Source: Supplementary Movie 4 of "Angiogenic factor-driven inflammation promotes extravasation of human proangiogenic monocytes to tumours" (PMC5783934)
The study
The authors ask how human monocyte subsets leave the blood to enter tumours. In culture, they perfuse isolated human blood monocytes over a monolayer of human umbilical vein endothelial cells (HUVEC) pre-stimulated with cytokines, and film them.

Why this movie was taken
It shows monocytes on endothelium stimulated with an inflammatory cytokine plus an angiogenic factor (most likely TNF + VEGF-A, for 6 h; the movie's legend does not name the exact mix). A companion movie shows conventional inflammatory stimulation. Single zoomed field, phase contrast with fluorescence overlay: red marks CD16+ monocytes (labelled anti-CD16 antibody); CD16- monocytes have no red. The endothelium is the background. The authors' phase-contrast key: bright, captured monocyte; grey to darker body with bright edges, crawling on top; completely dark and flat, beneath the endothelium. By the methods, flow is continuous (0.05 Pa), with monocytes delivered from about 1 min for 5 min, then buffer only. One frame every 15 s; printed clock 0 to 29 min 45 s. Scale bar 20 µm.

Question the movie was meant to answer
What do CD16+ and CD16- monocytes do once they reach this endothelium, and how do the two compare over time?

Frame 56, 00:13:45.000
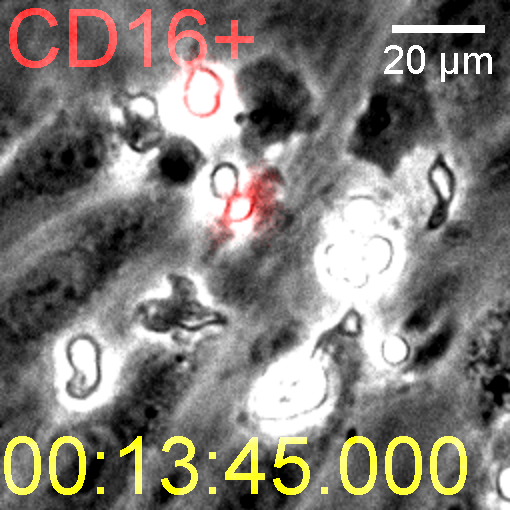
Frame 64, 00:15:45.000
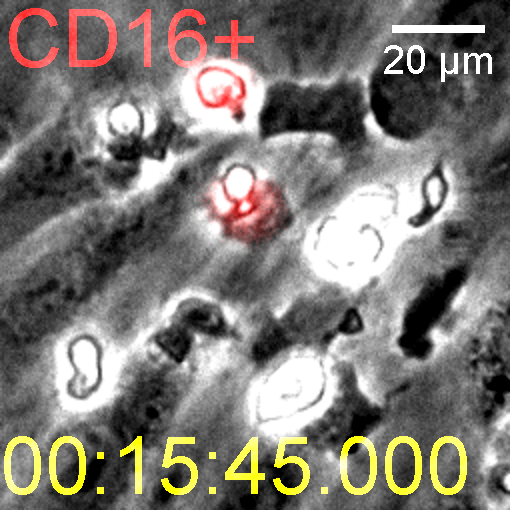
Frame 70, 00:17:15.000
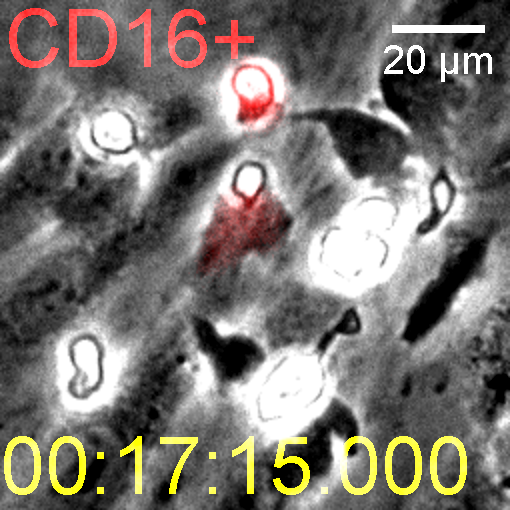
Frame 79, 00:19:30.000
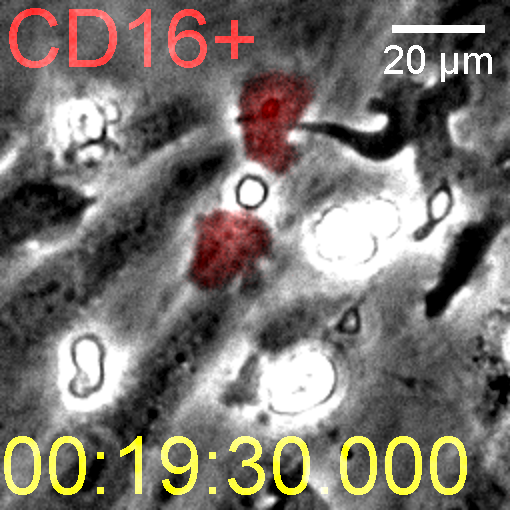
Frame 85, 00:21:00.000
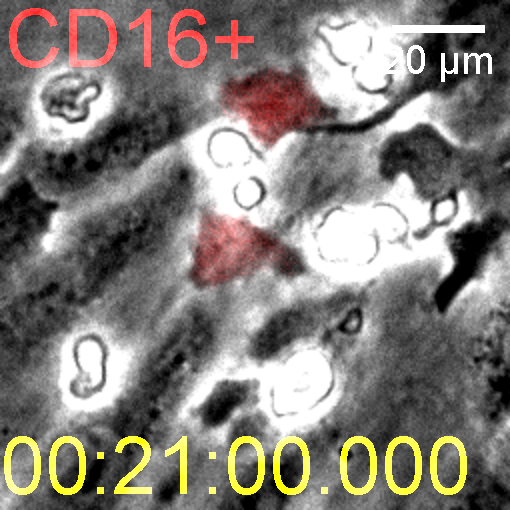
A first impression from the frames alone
One small endothelial site seems to be reused as a portal by three monocytes, one of them CD16+. Seen: the last bright point of an unlabelled cluster cell lies here at 13:30. The last bright spot of the upper CD16+ monocyte lies only about 3-4 µm away at 18:30. The remnant of the unlabelled spindle-shaped cell disappears within roughly 9 µm of both at 29:00-29:45, after its tip had pointed toward the site at 27:00. A small dark dot stays fixed here from about 13:45 to 19:30, across the first two entries. Inference: a local opening, such as a tricellular corner, a weakened junction or a chemokine/ICAM-1-rich patch, stays permissive for at least 16 min and serves both subsets. The notes mention a shared region but not reuse at this scale. Caution: positions were read by eye, crossing is inferred from phase contrast, and cells were also captured close together here.

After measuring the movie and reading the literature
Three monocytes entered at one small spot
Three white blood cells of two kinds slipped under the same vessel-lining layer within about 7 micrometres of each other over 15 minutes, but they had gathered there beforehand, so this movie cannot show that they shared one opening.

What cannot be tested comes first. Whether these cells used one opening needs a junction or ICAM-1 label at this site and sparse delivery in more fields. The files have neither. What follows concerns position and timing at one site.

What is seen. Three of seven clear entries end close together in the upper middle of the field: a CD16- cell at 13:30, one of the two CD16+ cells at 18:30, and a CD16- spindle-shaped cell at 29:00. Their last bright points are 3.6, 3.8 and 7.4 µm apart; reading error and drift put the span between about 6 and 9 µm. The first reader's observation holds.

The dark dot appears at the first cell's rear and is left behind as it crawls away. It is followed to about 20:00, nine minutes before the third entry. The CD16+ cell touches it but enters 5.9 µm away. Four comparison entries leave no such dot, so this is one event and says nothing general about remnants guiding cells.

Does closeness mean reuse? Cells 1 and 2 belonged to one clump that moved here, and cell 3 landed 3.1 µm from its entry point. Keeping arrest places and travel distances, a triple this tight arises in 7-14% of trials, and up to 24% with ambiguous entries included. Against my reading, leaving out one entry gives 1.6% and uniform placement 2.0%. Seven hand-read entries cannot settle this, and the site was chosen after the fact. Near-collinearity, which I first counted as support for a shared border, disappears with reading error.

Elsewhere. In Movie 2, none of 26 hand-collected entries has another within about one cell diameter. Movie 3 entries look separate. Movie 1, with VE-cadherin, is too crowded. None is a certain match for the stimulus.

Source and literature. Fig. 5a prints the first two entries without comment. Fig. 3, Supplementary Figs 6 and 8 show crawling under TNF, junctional crossing, and CD16+ cells beneath the endothelium, not site reuse. Successive neutrophils using one exit site on TNF-treated HUVEC is published, as is a three-cell definition of a hotspot in mice. What remains is a mixed-subset monocyte example, unproven.

Verdict: the proximity is real, prior gathering is the likelier cause, and reuse stays open. Test: live VE-cadherin and ICAM-1 with sparse delivery, scored against arrest positions.

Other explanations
1. A true endothelial hotspot (ICAM-1-rich patch, junctional protrusion, tricellular corner), about 27%. For: 3 of 7 entries within one monocyte diameter, both subsets, 15.5 min; 1.6-2% chance under two of the nulls. Against: 7-24% under the other full-catalogue, arrest-based nulls; no junction or ICAM-1 label; no border visible there before arrival; 0 comparable pairs among 26 entries in Movie 2.
2. Cell 1 helps cell 2 through its rear remnant or a gap held open, about 10%. For: the CD16+ process touched the dot; cell 1's thin tail ended near E2 around frames 67-75. Against: one pair only; no left-behind dot at four comparison entries; the CD16+ cell entered 5.9 µm from the dot; the dot is lost about 9 min before E3.
3. Artefact (drift, misread phase, repeated frames), about 3%. Drift 1-2 µm, no duplicate frame flagged; the shrinking-point sequence is clear in all three and resembles comparison entries.

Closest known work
Nearest: PMC8437435 (opened by passages): TNF-treated HUVEC; after one neutrophil crosses at a junctional membrane protrusion, others follow through the same exit site. Same: sequential reuse in HUVEC. Differs: neutrophils, endothelial membrane labelled.
PMC6456621 (opened by passages): mouse venules; hotspot defined as at least three successive neutrophils at the same site.
PMC9827561 (opened): TNF-treated HUVEC under flow; nearest-neighbour test; about 75% of crossings within 50 µm of another; ICAM-1 heterogeneity sets location.
PMC10407253 (opened by passages): second neutrophil wave found near the first.
PMC10503216 (title and opening only): ICAM-2 and hotspots.
What is left as new: only the cell type, one site where a CD16+ and two CD16- human monocytes enter within 7.4 µm, with reuse unproven. Two searches gave no direct monocyte match in the results listed.

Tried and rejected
Collinearity as a sign of a shared border: withdrawn, 18% by chance with reading error. Automatic ring tracking in Movie 2 broke tracks and failed at linking; 26 starts were then collected by hand from checks. The arrested-cell detector in a check also marked caption text and some ridges, and Movie 2's pixel size was not established, so that null is approximate and 'one cell diameter' is by eye. Drift could not be measured at the site itself; low-score matches in a check were ignored. Uniform placement was rejected as the main null because it ignores where cells land, but its 2.0% is reported. Seven clear entries exclude ambiguous crossings in the right-hand clump and at far left.

